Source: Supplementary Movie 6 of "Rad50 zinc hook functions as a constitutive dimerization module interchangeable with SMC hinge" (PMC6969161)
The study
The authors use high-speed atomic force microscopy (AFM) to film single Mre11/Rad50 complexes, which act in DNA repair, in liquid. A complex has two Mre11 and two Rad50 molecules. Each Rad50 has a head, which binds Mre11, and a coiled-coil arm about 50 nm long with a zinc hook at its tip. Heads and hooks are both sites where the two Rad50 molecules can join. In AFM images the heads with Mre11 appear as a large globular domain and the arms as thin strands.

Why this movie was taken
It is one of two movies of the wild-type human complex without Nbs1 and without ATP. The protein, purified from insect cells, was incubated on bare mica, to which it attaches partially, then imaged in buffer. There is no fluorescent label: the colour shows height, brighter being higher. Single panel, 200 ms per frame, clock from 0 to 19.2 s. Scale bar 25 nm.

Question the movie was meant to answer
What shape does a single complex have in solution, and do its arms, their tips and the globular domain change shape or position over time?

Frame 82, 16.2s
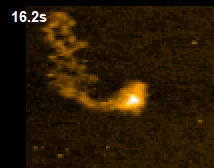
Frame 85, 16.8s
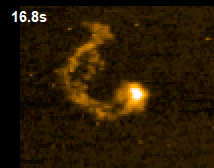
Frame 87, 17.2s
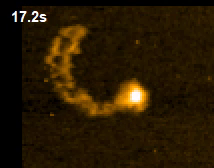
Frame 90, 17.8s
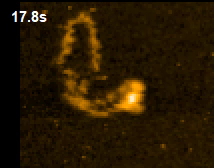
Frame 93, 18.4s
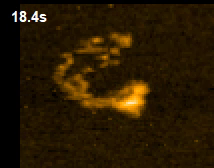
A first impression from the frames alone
The globule switches reversibly between a compact form and a lower, lobed form late in the movie. Seen: until about 15 s the heads and Mre11 form a compact peak. In frames 80, 82 and 83 the peak is smaller and off-centre, with a second lobe on a side from which no arm leaves. Frames 85-87 are compact and tall again. Frames 88-97 are lobed again, with a lower peak while the arms keep their height. The same lobed outline returns after a compact interval, and it occurs with a paired stem (82, 93, 94, 97), so an arm root does not explain it well. Inference: this could be a metastable second arrangement, for example one Rad50 head or part of the Mre11 dimer shifting, or the globule rolling on mica. It happens without ATP. One molecule and two episodes cannot separate these, and a reversible tip change remains possible.

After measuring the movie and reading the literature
DNA-repair protein head changes shape, recovers, changes again
In the last four seconds of a film of one human Mre11/Rad50 molecule, its head twice took on a similar lobed shape with one return to the compact shape in between, but a single molecule on a surface cannot show whether the protein rearranged, rolled, or merely wobbled more than before.

The Mre11/Rad50 head is the globule where two Rad50 ATPase heads sit on an Mre11 dimer. The first reader saw it turn from a compact peak to a lower, lobed form, return, and turn again. The test that would give the cause, unclipped heights from several molecules against simulated AFM images, cannot be run here, and the one other molecule measured did not switch. What follows concerns one molecule, two episodes and one complete return.

The pixels bear out the observation. Frames 79-83 show a smaller off-centre peak and a shoulder at upper right; 84-87 are compact; 88-89 lie between; 90-97 are lobed to the end. Scored against templates from 90-97 and 43-73, frames 80-83, which were not in the templates, give 0.15 to 0.28, frames 84-87 give -0.41 to -0.70, and 1-78 average -0.43, SD 0.15. Difference maps of the two episodes correlate 0.89.

Other measurements blur the picture of two states. Nine frames are intermediate. An earlier block, from frame 37, already correlates 0.71 with the late change, and frame 35 falls within the range of 80-83 on the main shape axis. The episodes are unequal: the mean peak falls to 1.53 from 1.83 in the second but only to 1.73 in the first.

Is it the microscope? Arms keep their height, sharpness and noise hold, and arms show no double at the lobe offset. A set-back second tip could mark only the tall globule, but tip broadening cannot lower a peak; I give it 0.15. An arm root is weaker: strand spread does not follow the score (rho -0.11), although in some lobed frames a strand runs to the lobe.

The best account is a real, reversible change of this globule on mica. Rolling, re-seating or enhanced wobble is at least as likely as subunits shifting. None of five other movies shows it, and only movie 5 was measured: a steady asymmetric head, one cluster.

The paper partly has this. With Fig. 2c and movies 5 and 6 it says the globular domain 'seems to change its structure', the arms spreading or lying parallel accordingly; Fig. 2c does not show the lobed form. Head rearrangement without ATP is known from LRET on archaeal Mre11-Rad50, and head engagement without ATP from high-speed AFM of condensin. What remains new is the timing and one return of a lobed form in one ring.

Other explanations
1. Continuous wobble or rolling without a second state (within the 0.5 above). For: 9 intermediate frames, early block r = 0.71, frame 35 inside the episode-one PC1 range. Against: two sustained runs; highest four-frame mean score before the late episodes is -0.17.
2. Tip change or double tip, about 0.15. For: a second asperity set back by more than the arm height would mark only the tall globule, so undoubled arms do not exclude it. Against: no secondary arm autocorrelation near the lobe offset (dy -10, dx 4: 0.26 lobed, 0.31 compact), sharpness 0.047/0.045 versus 0.049; dilation does not lower a peak; no special laboratory-frame match with movie 5 (0.904 at 0 degrees, median 0.898). Episode one, where the peak drop is small and clipped, is the less protected from this rival.
3. Arm root beside the head, about 0.07. For: strands separated near the head in 83, 91, 92, 96; a faint edge joins lobe and stem in 93, 97. Against: crude strand spread, 9-16 nm from the peak, does not follow the score (Spearman -0.11, p = 0.29); lobe (0.82) higher than arms (0.54).
4. Display or scan distortion, about 0.03. Against: arms and mica noise constant; one reproducible shape in 12 frames.

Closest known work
Nearest: PMC6969161 (source, opened): same movie; already says qualitatively that the globular domain seems to change structure, coupled to arm angle. Left as new: timing, one complete return, and the lobed form, in 1 molecule.
PMC8824468 (passages opened): P. furiosus Mre11-Rad50 samples closed, partially open and open conformations with and without nucleotide (LRET). Same: head rearrangement without ATP. Differs: archaeal, ensemble distances, no single-molecule time course.
PMC4785793 (passages opened): high-speed AFM of condensin Smc2-Smc4; heads engage and disengage reversibly without ATP. Differs: another protein, full head separation or head-hinge contact, no Mre11.
PMC3642328, PMC9061753, PMC12446458, PMC6265447: abstract openings only; no head-shape switching in those openings.

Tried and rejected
- Double tip: no doubled arms, no sharpness change; not fully excluded.
- Tip imprint shared with movie 5: laboratory-frame match near the median rotation.
- Autoscaling: arms and mica constant.
- Coupling to arm spread: none found with a crude measure.
- Two discrete states: BIC favours two, but clipping, time dependence and overlap of frame 35 with 80-83 make it weak.
- Same switch in movie 5: not found.
- Could not be run: heights in nm, volume conservation, simulated AFM, other molecules under a fresh tip.
- A check failed (import error), redone in a check.

